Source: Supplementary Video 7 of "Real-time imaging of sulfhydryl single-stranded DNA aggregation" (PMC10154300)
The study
The authors use in situ liquid-phase transmission electron microscopy to film synthetic single-stranded DNA carrying a sulfhydryl (-SH) group at each end, and ask how sulfhydryl groups and the disulfide bonds they can form affect the behaviour of the molecules in solution. Unmodified DNA of the same sequence is the control in other movies.

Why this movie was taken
It follows sulfhydryl-modified DNA at a higher magnification. There are no cells, dyes or labels; the single grey-scale panel shows electron-image contrast only. The DNA is in phosphate-buffered saline, in a liquid layer about 100 nm thick sealed between two 10 nm silicon nitride membranes, imaged at 60 electrons per square ångström per second. Samples stood for 30 min at room temperature before loading. The paper uses 0.5 and 5 µM DNA; which applies here is not stated. Playback is stated as 6 times real time; no clock is printed, and many frames in the file are duplicates. Scale bar 10 nm.

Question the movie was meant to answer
What shape do individual sulfhydryl-modified DNA particles have in liquid, and does it change over time?

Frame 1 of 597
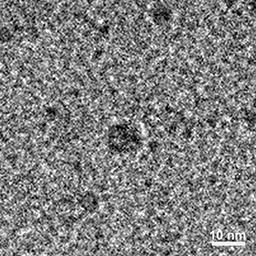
The actors here are short synthetic single strands of DNA with a sulfhydryl group at each end. Single-stranded DNA is a flexible, negatively charged chain. The salt in the buffer screens the repulsion between its phosphates, so thermal motion can fold it into changing coils. The thiols add chemistry at the ends: when oxidised, two of them can join as a disulfide, closing one strand into a loop or linking several strands into a chain or cluster. The experiment asks whether such links give the particles a particular shape, and whether that shape holds. The beam is also a possible actor, because water radiolysis can produce radicals that oxidise thiols, break disulfides or damage DNA.

At the start, the DNA is probably present as compact particles, some perhaps already linked during the 30 min before loading. The clearest, near the centre, is a rounded patch about 10 nm across that scatters more electrons than the liquid, with a mottled and perhaps paler interior. A fainter patch of about 5 nm lies below it, and other small dark spots barely rise above the noise. One projection cannot separate a loop from a folded coil or a multi-strand cluster, nor show whether the DNA is free or stuck to a membrane.

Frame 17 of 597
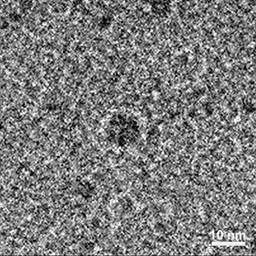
The DNA particles hold their positions and general size, which suggests that they are anchored rather than free in the liquid. The central particle, its lower neighbour and the dark spots near the top keep roughly the same spacing, then shift together by about 2 to 4 nm late in the interval, which reads mainly as stage or membrane drift. A free 10 nm particle in water would diffuse out of this field in far less than a second, so these are probably adsorbed to a silicon nitride membrane, a question the first frame left open.

The central particle stays compact and rounded, about 10 nm across, without opening, splitting or growing. Disulfide links could hold it together, but so could a folded coil pinned to the surface. Its mottling changes between frames without a trend, and the lower particle fades in and out, sometimes looking ring-like. Chain motion could contribute, but these changes are no larger than the noise, so no lasting shape change is established.

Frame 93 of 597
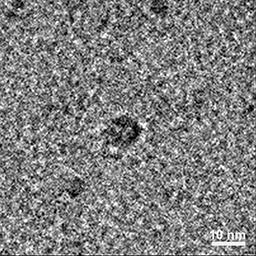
The DNA particles are not all held equally firmly. While the central particle keeps its spacing from the dark particles at the top and right edges, its smaller lower neighbour creeps sideways by about 3 nm, mostly in the second half of the interval. Drift would carry everything together, so this particle moves on its own, which corrects my earlier picture of uniformly fixed particles. It is still far too slow for free diffusion; probably it is weakly adsorbed, slipping as contacts with the membrane break and reform, perhaps helped by the beam.

The central particle remains one compact body about 10 nm across, neither opening nor joining its neighbour. It looks slightly wider than tall in the later frames and ends with a denser rim on the side away from its neighbour and a paler interior. A loop or rearranging coil could produce this, but noise still blurs the outline, so neither a ring nor a lasting shape change is established, and disulfide bonds themselves remain invisible.

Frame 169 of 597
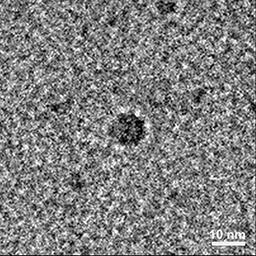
The central DNA particle keeps both its outer form and a filled interior. It remains a single rounded body about 9 to 10 nm across. Single frames look like a rim, a disc or a crescent in turn, but neighbouring frames averaged together give a filled body every time, so these looks do not show segments moving. One feature does survive averaging: the side away from the lower neighbour is denser and the flank toward it is weaker. A coil or linked cluster could be thicker there, though the pale fringe along that side suggests slight defocus, which would exaggerate the difference.

The lower neighbour keeps creeping. It stays 22 to 23 nm from the central particle but moves about 2.5 nm partly around it, measured against a small dark particle that holds its place. This is what a weakly adsorbed coil would do as single membrane contacts release and catch again. It is distinct early and faint later, without clear evidence of loss. Nothing merges or opens; disulfides could account for that stability, but so could adsorption.

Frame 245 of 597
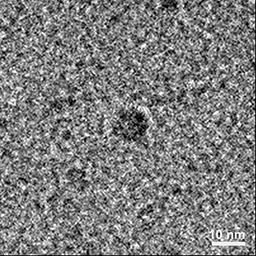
The central DNA particle shows no resolved internal change. Individual frames pass from a rim to a disc to a crescent and back, but averaged frames throughout the interval give the same filled body, about 9 to 10 nm across and weaker on the flank toward its lower neighbour. The variation inside it is no larger than that of the empty liquid. Segments may well fluctuate within this coil or linked cluster, as thermal motion would require, but faster or on a finer scale than these images can follow. The bright fringe hugging the dense side suggests that optics exaggerate the asymmetry.

The lower neighbour fades, is weakest midway, and returns as a patch of about 5 nm, briefly ring-like. Its return supports intermittent contrast rather than desorption or destruction, perhaps as the chain flattens or reorients on the membrane. It has meanwhile slid roughly another 2 to 3 nm relative to the small fixed particle, again without coming closer to the central one. Despite accumulating electron dose, neither particle visibly breaks up or joins the other; disulfide links remain one possible reason, alongside adsorption.

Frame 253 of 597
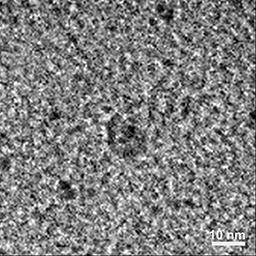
The central DNA particle stays one compact, filled body weighted to the side away from its lower neighbour, then looks different in a single step at the end. The dense spot on that flank recurs in frames that share much of their noise, so it may not be a real, persistent arrangement. In the last frame the body is slightly broader, about 11 to 12 nm, with a dark arc on the opposite flank and a dense spot inside. A coil or linked cluster could have rolled or rearranged, but the grain across the whole field coarsens at once and the pale fringe vanishes, so a focus change or recording break is more likely. The real rearrangement, if there was one, may have happened unseen across that break. The earlier asymmetry may therefore owe more to optics than I suggested.

Most particles jump together by about 2 to 3 nm and keep their mutual spacings, so these are the same particles at the same magnification. The lower neighbour becomes denser and appears about 24 to 25 nm away rather than 22 to 23 nm; it may have slipped again on the membrane, though its faint earlier outline makes this uncertain. Neither visibly fragments or merges.

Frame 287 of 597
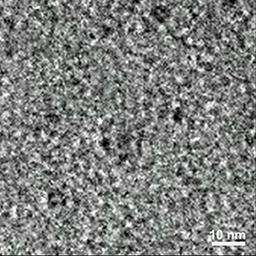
The central DNA particle keeps a layered form throughout: a rim about 12 to 13 nm across surrounds a separate dense core, with a paler zone between. Averages early and late in the interval, with different noise, both show it, so the separate spots in the last frames are noise breaking up a weak outline rather than DNA loosening. The rim is densest on the flank toward the lower neighbour and weak on the side away from it and at the far end. Linked strands could form such a body, with the outer segments spread as a loop and the rest folded tightly inside. Because it first appeared together with the change in grain, part of the paler zone could still be a defocus effect on a dense body.

The lower neighbour fades and returns as a mottled patch of about 5 to 6 nm, ending with a paler centre, which a small loop or a folded coil could give. It slides from about 24 to 26 nm away, so it is loosely held. The late shift of about 2 to 3 nm is shared by the main particles and is therefore mainly drift. No merging is visible.

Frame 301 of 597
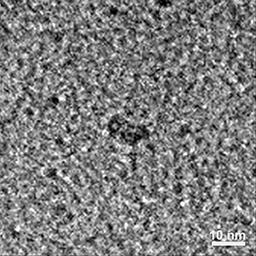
The central DNA particle keeps its rim and dense core up to the frame before the last, and nothing shows it folding. The rim is about 12 to 13 nm across, densest toward the lower neighbour and thinnest at the far end, with a compact core inside. This confirms that the separate spots I noted before were noise and that the DNA was not loosening.

The current frame suddenly shows a tilted two-lobed body about 12 nm long, but this is not a step in the behaviour of the DNA. Its grain has nothing in common with the frame just before and matches another part of the recording, and the surrounding spots do not keep their places, so it is an image out of sequence. No collapse, roll or refolding of a disulfide-linked cluster should be read from it here.

The lower neighbour fades and returns beforehand, about 27 nm from the central particle, still creeping on the membrane. Neither splitting nor merging is seen.

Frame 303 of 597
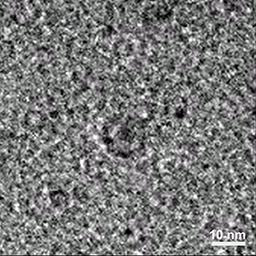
The central DNA particle is the same rim-and-core body as before the out-of-sequence image: about 12 to 13 nm across, with a dense rim on the flank toward its lower neighbour and a compact dense spot inside. It did not collapse and recover. The frames on either side of that image show one continuous arrangement, as expected for flexible DNA held by lasting links or by its membrane contacts. In the current frame the core is slightly fainter and the far side weak, but two frames cannot separate such differences from noise.

The lower neighbour is recognisable as a 5 to 6 nm patch, partly ring-like, about 27 nm away, so it was never lost. A closed loop or linked cluster around a denser fold could give the central pattern, as could a defocused coil; disulfides remain unproven.

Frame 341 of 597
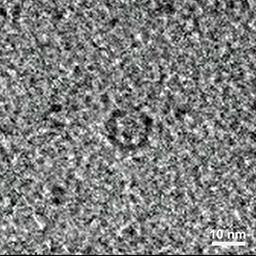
The central DNA particle becomes more clearly a ring as its dense core thins. Its rim, about 12 to 13 nm across, surrounds a paler interior and is nearly closed in averages of frames with different noise, so the ring is not a chance pattern. The side away from the lower neighbour, weak before, fills in, so the rim grows more even; only the far end stays thin. Meanwhile the core loses about half of its contrast. The total contrast of the particle does not fall measurably, so inner segments may be spreading outward toward the rim, although the core could also be thinning by itself.

A closed loop with a strand folded inside, or several disulfide-linked strands, could give this form; end-joining would explain a nearly complete rim. A hollow-looking coil flattened on the membrane remains possible, and defocus may still sharpen the rim.

The lower neighbour fades, then returns as a compact, slightly elongated 5 to 6 nm patch about 28 nm away. Neither joins the other, and most displacement looks like drift.

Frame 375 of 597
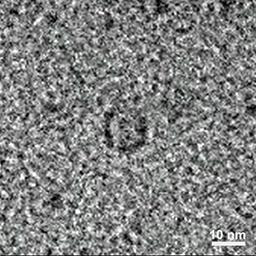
The central DNA particle loses most of its inner core and is left as a thin-ended ring. The dense material that sat inside the rim fades through the interval and by the end is barely above the liquid, while the two sides and the end nearer the lower neighbour stay dense. Single frames suggest a slightly longer body or a U, but the average outline stays about 12 to 13 nm in both directions, so stretching is not established. The far end remains the weakest part, with a gap of about 25 to 30 degrees, yet still slightly darker than background.

A loop or linked cluster whose inner fold opened out, lifted off the membrane or was lost would look like this. The total contrast changes too little to tell whether that DNA moved into the rim. The rim persists while the noise changes, which favours connected segments, but disulfide closure remains an inference.

The lower neighbour fades midway and returns about 30 nm away, against 28 nm earlier, so it has slipped a little more on the membrane. Neither particle merges or fragments.

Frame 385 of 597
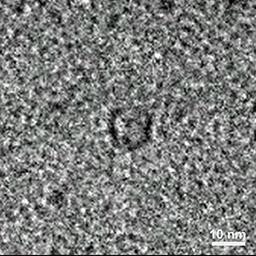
The central DNA particle holds its ring with a thin far end, and no flexing is established in these few frames. Single frames look like a U, then a nearly closed ring, then a U again, but they share much of their noise, and their average shows one outline: two dense sides and a dense end nearer the lower neighbour, about 12 to 13 nm across, with a far end only a little darker than the liquid. The interior is now pale, so the core that once filled it is gone or too thin to see.

A flexible loop or linked cluster could thin at one place because fewer strands lie there, because that stretch lifts from the membrane, or because a link is giving way. Disulfides may hold the rest, but membrane contacts could do the same.

The lower neighbour stays visible for most of the interval as a dense 4 to 5 nm patch, still about 30 nm away, so it is probably anchored. The late shift of about 2 nm is shared by the other particles and is mainly drift.

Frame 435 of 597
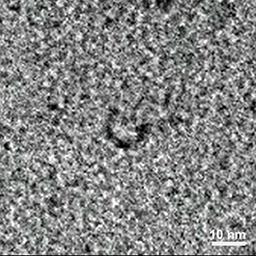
The central DNA particle opens: its ring becomes a U with a lasting gap at the far end. That end, thin but still visible at first, fades to the level of the bare liquid by about frame 410 and does not come back, while the gap widens from about 55 to 95 degrees. Nearly complete rings appear in single frames but not when frames are averaged. At the same time the end nearer the lower neighbour and the arm on the side away from it grow denser, and in the current frame that arm looks short and clumped. The width stays about 13 nm, so the arms have not sprung apart.

Segments may be withdrawing from the far end into the rest of the U, as flexible DNA would after a link gave way. The missing stretch could also have been lost or have lifted off the membrane. A broken disulfide or a beam-damaged backbone is a guess; in irradiated water hydroxyl radicals are the main attackers of DNA (PMC6801490), but nothing here reports a bond.

A faint patch just beyond that arm recurs, with no resolved connection. The lower neighbour fades, then is barely visible about 30 to 31 nm away.

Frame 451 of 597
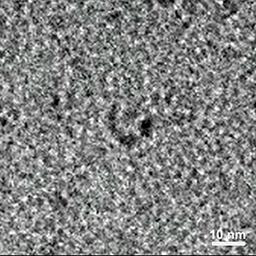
The central DNA particle keeps its open U while mass appears to gather within one arm. The arm noted as ending in a clump is an extended dense band early on. It then looks shorter, ending as a compact knot about 5 nm long, while the near end and opposite arm become fainter. A flexible strand or linked cluster could do this by folding or stacking segments locally, or by tilting that arm along the beam so that more DNA overlaps in projection. The knot is no denser than the band was, so it may also be what remains as the arm shortens.

A thin gap now separates the knot from the near end, but it is seen in few frames, so it is not evidence of a broken chain or disulfide. The far end stays at the level of the bare liquid, with a gap of about 105 degrees, so the opening persists, although DNA lifted off the membrane could still bridge it unseen.

The faint patch beyond the knot is clearest midway, then fades without a resolved connection. The lower neighbour remains faint, about 31 nm away, and probably anchored.

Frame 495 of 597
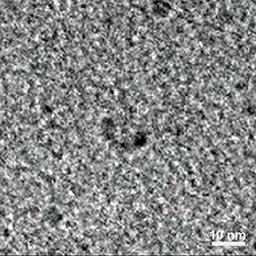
The central DNA particle shortens: both arms of the U draw back from the open end, leaving a shallower arc. Its width stays near 13 nm, but its depth falls from about 12 to 9 or 10 nm and the gap widens from about 110 to 135 degrees. The dense knot in one arm stretches and gathers again into a rounded clump about 4 nm across, ending roughly 2 nm closer to the near end than drift explains. The gap that set it apart closes at times, so the chain was not broken there.

The total contrast of the particle is falling too, from about four fifths to two thirds of its value as a closed ring, while what remains is no denser. DNA is therefore not simply packing into the knot; part of it has probably left, thinned, or lifted off the membrane. Retreat from two free ends suits a U that was once closed and is now losing material from its tips, possibly helped by beam damage. Disulfides may link the segments that remain, but the U does not demonstrate end-to-end closure.

The lower neighbour returns as a 5 nm patch about 33 nm from where the ring was centred, still probably anchored.

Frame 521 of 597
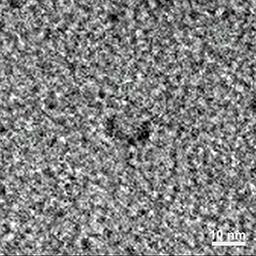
The central DNA particle lets its dense knot spread back along the arm while keeping its shallow U. The knot stays compact, about 4 nm across, for the first third of the interval. It then merges with the near end and lengthens outward into a mottled band about 6 nm long; the opposite arm looks patchy in places but is present throughout in averaged frames. The U is about 13 nm wide and 9 nm deep. The total contrast stays the same across this spreading, so here mass moves along the arm rather than being gained or lost. The knot was probably a temporary fold or tilt of flexible DNA rather than permanent condensation or beam-driven collapse.

The far end is still no darker than the liquid, so an open U fits better than a loop with an unseen side, though lifted DNA cannot be excluded. Disulfides could keep several strands connected while they bend, but membrane contacts could also preserve this course. The lower neighbour is faint late in the interval and is not identifiable now; given its earlier returns, loss is not established.

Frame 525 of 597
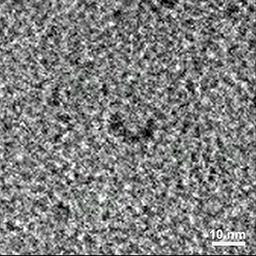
The central DNA particle holds its shallow, open U, and these few frames show no resolved change. The near end looks broken into separate patches at first and continuous later, but averages before and after both show a continuous band linking two arms, about 13 nm wide, so the patches are noise. The noise is renewed within the interval and the same course returns, which supports a connected, flexible strand or linked cluster over unrelated dark spots.

The far end stays at the level of the liquid, favouring an open U, but lifted DNA could still close it. Disulfides within the particle remain possible; membrane contacts alone could also hold this bend. The small final displacement is shared with nearby spots, so it is mainly drift. A patch of about 5 nm reappears roughly 33 nm away, probably the lower neighbour, so it was likely not lost.

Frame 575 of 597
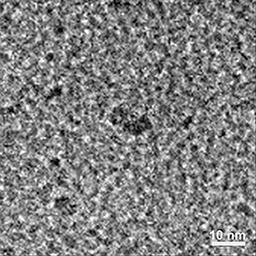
The central DNA particle shrinks from an open U to a short two-lobed body. Both arms keep retreating until the gap covers about half the original circle. The remnant, about 12 nm long and 8 nm deep, has a larger mottled lobe joined to a smaller one with a paler centre. The change builds over several frames and across changes in noise. One arm may have curled back along the near end, but folding alone should keep the DNA and make it denser. Instead the lobes are no denser than the U was, and the total contrast falls to less than half of the closed ring, while a small reference particle does not fade to match. DNA has therefore probably been lost, thinned or lifted from the membrane, perhaps through beam damage to the chain or its disulfides, which this movie cannot report.

By about frame 570 a small dark spot appears about 5 nm from the centre of the larger lobe. It could be a released piece or another small DNA particle settling there.

The image at frame 301 shares its grain with frames 572 and 573, so it belongs to this stage and was out of sequence, not a recurring conformation. The lower neighbour returns about 33 nm from the old ring centre, still probably anchored.

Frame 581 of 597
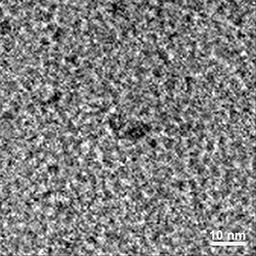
The central DNA particle keeps its two-lobed form rather than reopening into the U, so the shrinkage in my last note was not a one-frame accident. The larger lobe stays dense throughout, about 7 nm by 4 to 5 nm, while the smaller one is weaker. Its pale centre, brief ring and final streak each appear in single frames sharing much of their noise, so they do not show a loop flickering; only its lower average density is secure. Less DNA may lie there, or it may tilt or lift away from the membrane.

The link between lobes looks thin late, but such gaps have refilled before, so neither chain breakage nor disulfide cleavage is shown. Disulfides could tether the lobes; membrane contacts could do the same. The small dark spot about 5 nm from the centre of the larger lobe remains, with a narrow clear space between them. The roughly 2 nm displacement is shared with surrounding spots and is drift. The lower neighbour fades, returns just before the end, then is lost in noise again, probably still anchored.

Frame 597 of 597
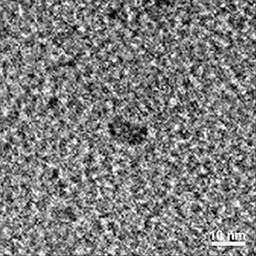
The central DNA particle ends the movie as a mottled, elongated remnant about 11 to 12 nm long and 6 to 7 nm across, with its two lobes connected. The smaller lobe darkens and fades along the way while the larger one stays dense, so the thin link in my last note was not a lasting break, although noise could hide a continuous link. The small dark spot beside the larger lobe holds its place.

The lower neighbour returns and persists about 33 nm from where the ring was centred, or 31 nm from the remnant. Other small dark spots hold their spacing, supporting membrane anchoring.

Over the movie, the central particle appears as a filled disc, then a ring with a dense core, an empty ring, a U that opens at the far end, and finally this two-lobed remnant. The remnant carries less than half of the ring's contrast, so the later change is not only bending of connected DNA: material is probably lost, thinned or lifted away. Disulfides could have closed the ring and could hold the remnant, and adsorption could do either; these images do not distinguish the two.

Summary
Flexible single-stranded DNA folds by thermal motion in a salt that screens its charge. Its end thiols can, when oxidised, join as disulfides that close or link strands. The central particle keeps its place relative to nearby spots, so it is probably adsorbed to a membrane. No clock is shown, so times are frame numbers. It is a filled, rounded body about 10 nm across until frame 252. After a break in the recording at 253 it is a rim about 12 to 13 nm across around a dense core. The core fades between about 300 and 375, leaving a nearly closed ring. From about 410 the far end is missing, and the arms of the resulting U shorten steadily. By 575 a two-lobed remnant is left, which lasts to 597 with less than half of the ring's total contrast. The image at 301 is out of sequence and belongs near 572. The lower neighbour slips on the membrane.

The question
The movie answers partly. The central particle has no single fixed shape. It is filled and rounded at first (1 to 252), a ring with a core and then an empty ring (253 to about 400), an open U (about 410 to 540), and two-lobed at the end (575 to 597). The opening is the best supported change, because the gap widens from about 30 degrees near 375 to half the circle or more by 597, across repeated renewals of the noise. The step from disc to ring is the least certain, since the grain of the whole field changes with it at 253 and stays changed. The images cannot show strand number, disulfides or three-dimensional form, and one well-resolved particle cannot represent the population. This movie has no unmodified control; in the authors' separate movie of unmodified DNA the spots are only about 3 nm across, against bodies of 9 to 10 nm in another movie of the thiol DNA.

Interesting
First, a ring stays open although single-stranded DNA bends over about 0.8 to 0.9 nm in 100 to 250 mM salt (PMC3919573) and normally coils. Its midline is about 35 nm long, which at about 0.69 nm per base (same source) needs at least 50 bases, so several linked strands or surface contacts may hold it. I am fairly sure of the ring, less of the cause. Reducing the thiols, using unmodified DNA and changing the membrane coating would separate these explanations.

Second, the U shrinks from its tips and loses contrast without growing denser, and a small separate spot appears beside it near the end. DNA may be leaving, thinning or lifting, perhaps after beam damage broke a chain or a disulfide. The knot that gathers and spreads (451 to 521) shows that mass also moves locally. I am fairly sure of the contrast loss, unsure of its cause. Repeats at several dose rates and with radical scavengers would test this.

Third, the lower neighbour moves from about 21 to 33 nm away, in slow slides, while other spots keep their spacing. This suggests uneven membrane binding; in other liquid-cell work particles near silicon nitride also move far more slowly than in bulk (PMC13235647). I am fairly sure it moved, despite its intermittent contrast. Drift-corrected tracking of many particles, by size and thiol state, would show whether linkage strengthens anchoring.

